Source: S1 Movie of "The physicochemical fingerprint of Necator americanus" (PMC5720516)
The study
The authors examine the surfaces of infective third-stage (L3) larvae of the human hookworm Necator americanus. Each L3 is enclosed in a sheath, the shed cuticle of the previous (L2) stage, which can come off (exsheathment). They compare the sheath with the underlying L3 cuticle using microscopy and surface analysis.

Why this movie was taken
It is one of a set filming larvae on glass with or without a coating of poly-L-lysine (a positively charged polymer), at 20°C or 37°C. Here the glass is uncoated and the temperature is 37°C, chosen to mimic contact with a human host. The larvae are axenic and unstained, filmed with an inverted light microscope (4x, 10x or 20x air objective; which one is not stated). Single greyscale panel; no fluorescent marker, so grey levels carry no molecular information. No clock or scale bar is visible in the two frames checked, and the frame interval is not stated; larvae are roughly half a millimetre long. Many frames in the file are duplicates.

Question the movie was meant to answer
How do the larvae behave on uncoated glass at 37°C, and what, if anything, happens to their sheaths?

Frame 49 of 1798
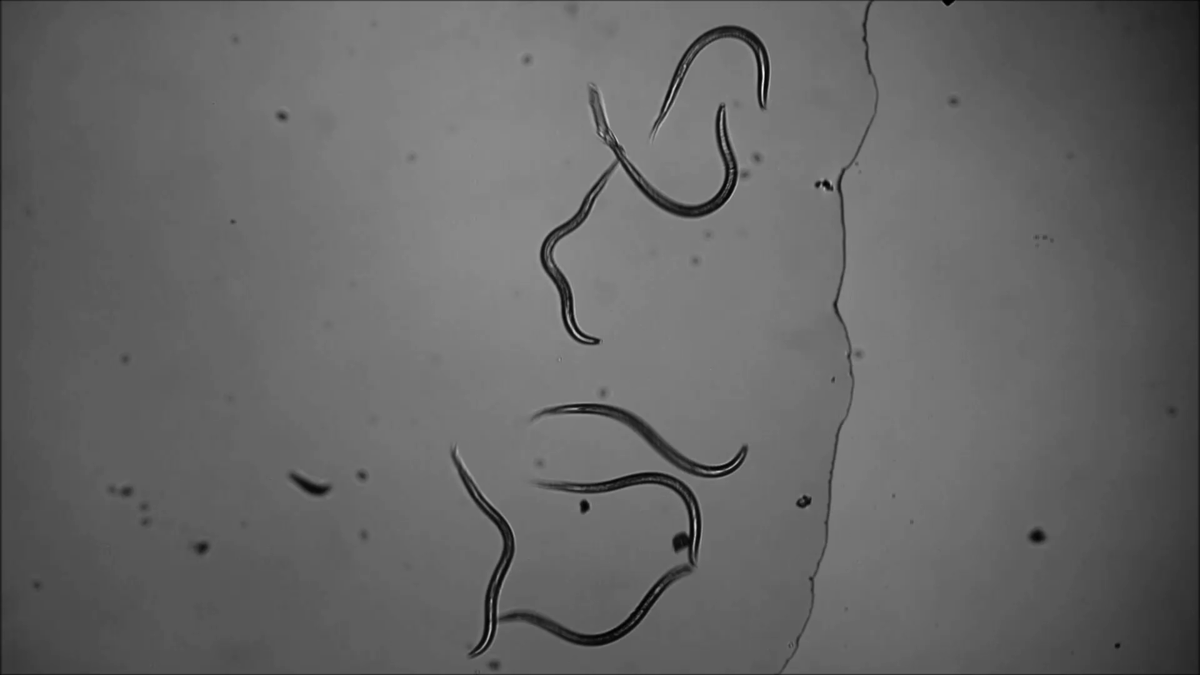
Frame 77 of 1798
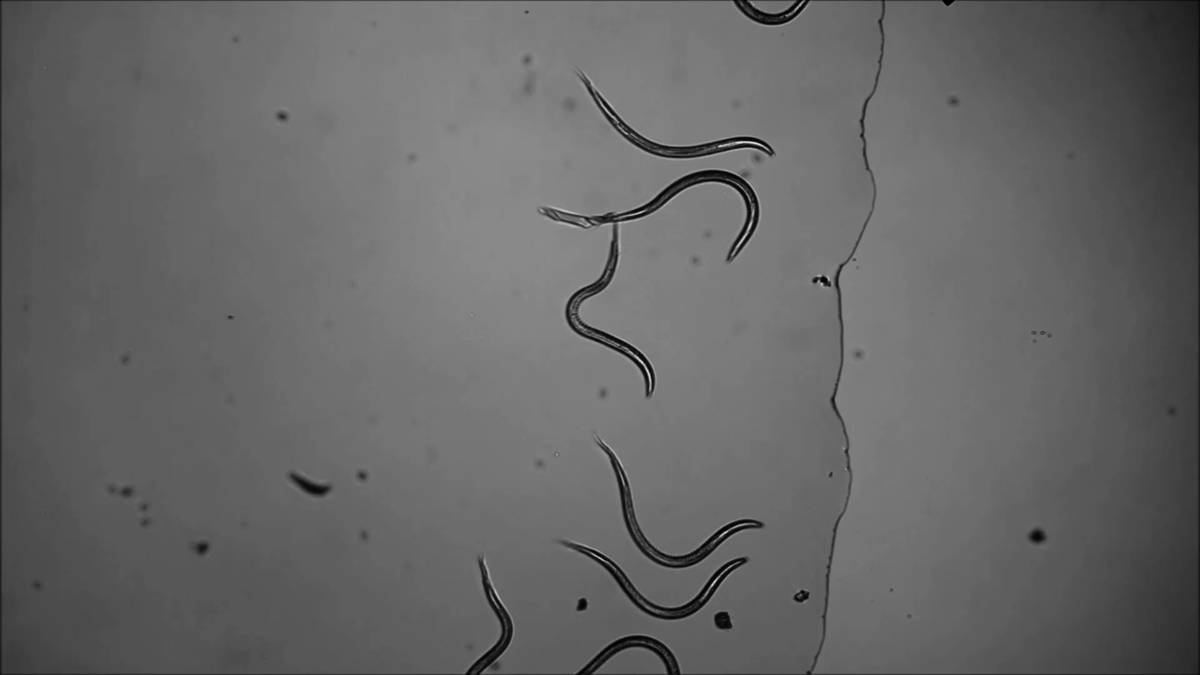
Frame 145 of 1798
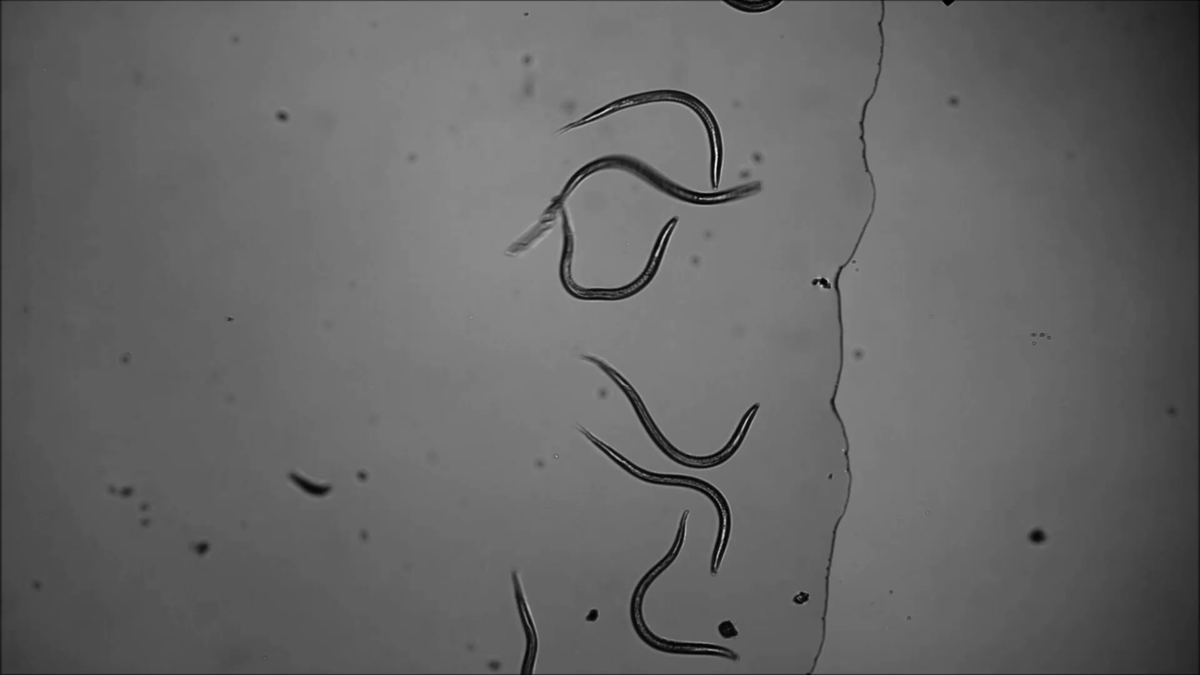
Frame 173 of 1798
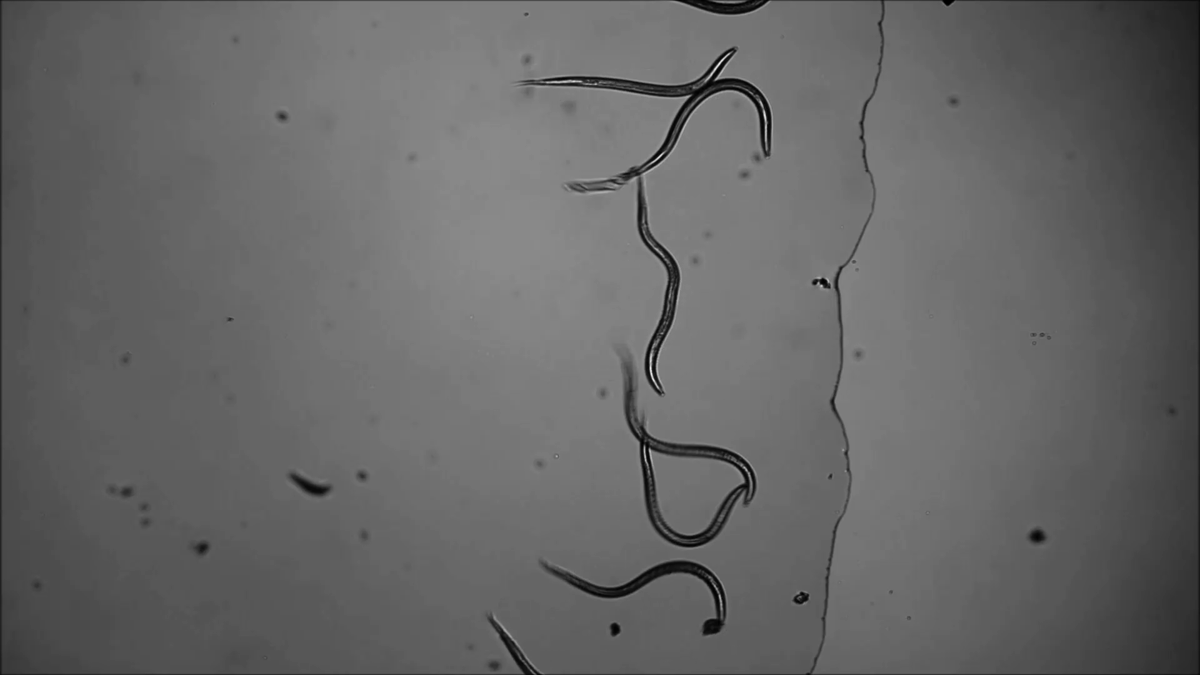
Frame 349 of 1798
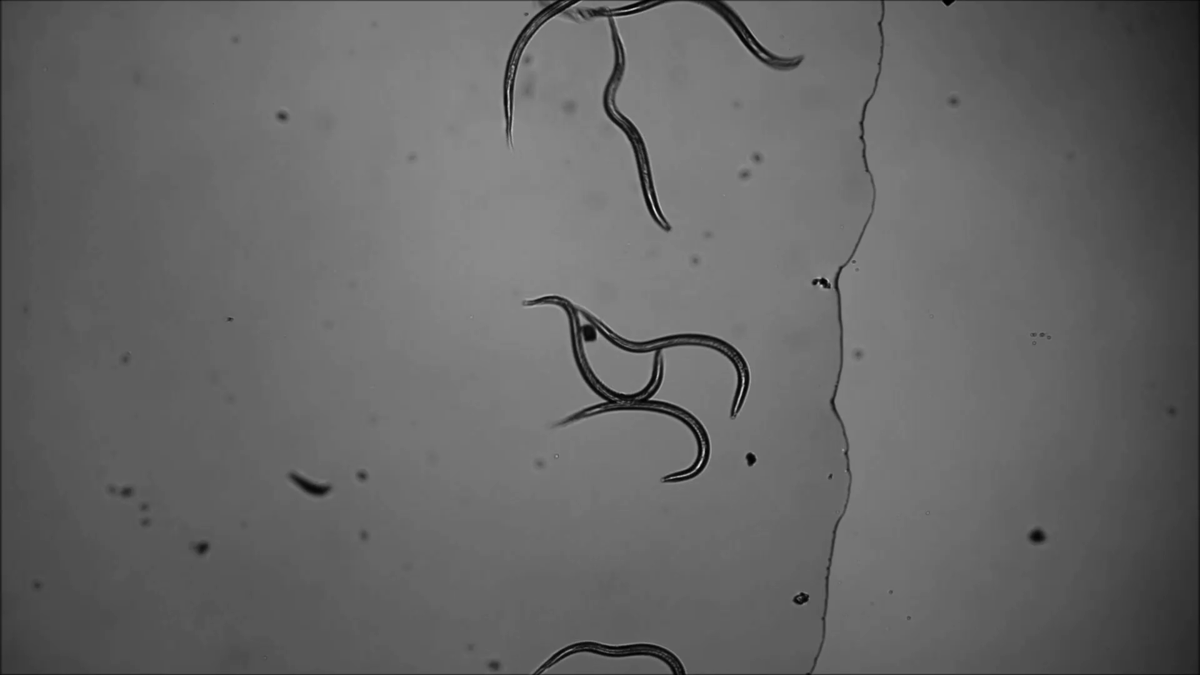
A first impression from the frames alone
Most larvae keep their blunt ends toward the liquid edge, a short distance inside it, without crossing. Seen: in frames 411, 462, 565, 577, 1129, 1437, 1643 and 1694 most blunt ends, presumably heads, face the edge and tails face away. The foremost heads stop roughly a quarter to a third of a body length short, and no larva crosses. Inference: larvae may swim toward the edge and be stopped by a thinning liquid wedge or meniscus, so poor progress may reflect a barrier as well as weak grip. Flow alignment, or attraction to an evaporation, oxygen or temperature gradient, could give the same pattern. The notes mention the orientation only at the end and treat thrashing as undirected.

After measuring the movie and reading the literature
Hookworm larvae held head-first inside a liquid edge
In one movie of a few hookworm larvae, nearly every measured larva close to what looks like the edge of its water film had its head toward that edge and stopped short of it; the cause is untested, with a film too thin to swim in the likeliest of several explanations.

The tests that would settle the cause are missing: film depth, tracer beads, a sealed chamber and an edge facing another way. What follows is a firm description of one movie and a tentative explanation.

The authors filmed these larvae to show that, without a sticky coating, they move freely and keep their sheaths. The movie also shows a pattern not mentioned in the passages read. A wavy line, fixed on the slide, bounds the larvae. Among isolated larvae centred within about one body length of it, the blunt head was on the line side in 206 of 210 detections, from about 4-8 animals. Heads never came closer than 0.21 body lengths; the median gap was 0.28-0.52 in 13 of 15 track pieces. No crossing was seen, though the segmentation could not have counted larvae wholly beyond the line.

One larva farther out faced away from frame 600 to 1400, then coiled, turned and approached. So the orientation is not imposed across the whole field. Trapping predicts this: animals pointing outward arrive and stay, others leave. But it is one animal, and its final stopping distance was not followed.

The supplement's contact angle for uncoated glass, 5.15 degrees, would make the film as deep as a larva about half a body length from its edge, matching the median nearest-body distance of 0.53. The same sum fails at the closest head approach, where the film would be only about half as deep as the head is wide. The angle during filming is unknown, and the line is only inferred to be the liquid edge. Tail blur, which might have revealed a wedge, is nearly as strong far from the line.

The other uncoated movie, at 20 C, repeats the bias in 5 of 7 track pieces, but for larvae standing well off a fainter line, while the one that came closest lay parallel to it. That weakens trapping and favours a shared starting orientation. The coated movies show no line in the frames viewed and cannot test it, though the few larvae measured in one also lean rightward.

Flow remains possible. A loose speck drifted toward the line in three stretches, slowing near it, but was also swept back once; evaporation or larval stirring could each move it.

The practical point is modest: poor net progress beside this line should not be read simply as lack of grip. The observation stands; the mechanism is open, with a thin-film barrier about even odds and probably ordinary.

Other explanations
1. Orientation shared from handling, batch or tail tethering. FOR: S2 shows the bias at a distance, S3 has a rightward bias without a visible line, though from few larvae, and some upper S1 larvae look joined at the tail. AGAINST: the far S1 larva reversed, and near heads keep swinging. About 20%.
2. Outward evaporative (coffee-ring) flow. FOR: the speck drifted toward the line in three stretches. AGAINST: one speck only, swept back once; larval stirring could move it; one larva faced and moved away for about 800 frames. About 15% as main cause.
3. Sensory attraction to an edge cue. FOR: one larva turned and approached. AGAINST: one event, after a long spell facing away; no gradient measured. About 8%.
4. The line is a scratch or dry residue. FOR: it never moves on the stage and is faint in S2. AGAINST: no crossing seen, and debris lies along it. About 7%.

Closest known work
Nearest paper opened: PMC5720516 (the source), same movies, free movement and no exsheathment on uncoated glass. Left as new relative to it: the head-to-line orientation and the stopping distance.
PMC10676818 (opened, passages): review of skin-penetrating larvae and sensory cues; nothing comparable at a liquid edge in the passages read.
PMC9163176 (not opened; start of abstract): evaporating particle-laden drops have outward capillary flow and ring deposits; same kind of drift as the speck, no animals.
PMC12022258 (not opened; start of abstract): robotic fish in shallow arenas swim mostly near walls; boundary accumulation at another scale.
From memory only, searched for without success: vinegar eels gathering head-first at drop edges; C. elegans attraction to surfaces and upstream swimming. Leads, not read.

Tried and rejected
A first full-frame run returned no output; a faster version replaced it. Head/tail sharpness did not separate near from far larvae (1.55 against 1.43). Pooling all S1 larvae gave only 73% head-to-line, because one far larva faced away; the split by distance (1.15 L) was chosen after seeing this. The wedge estimate fits the body-gap median but not the closest head approach. Fixed dirt was not used as tracer. No absolute speeds are given: the file's frame interval is unknown. Tracks are linked by nearest position and may mix larvae.

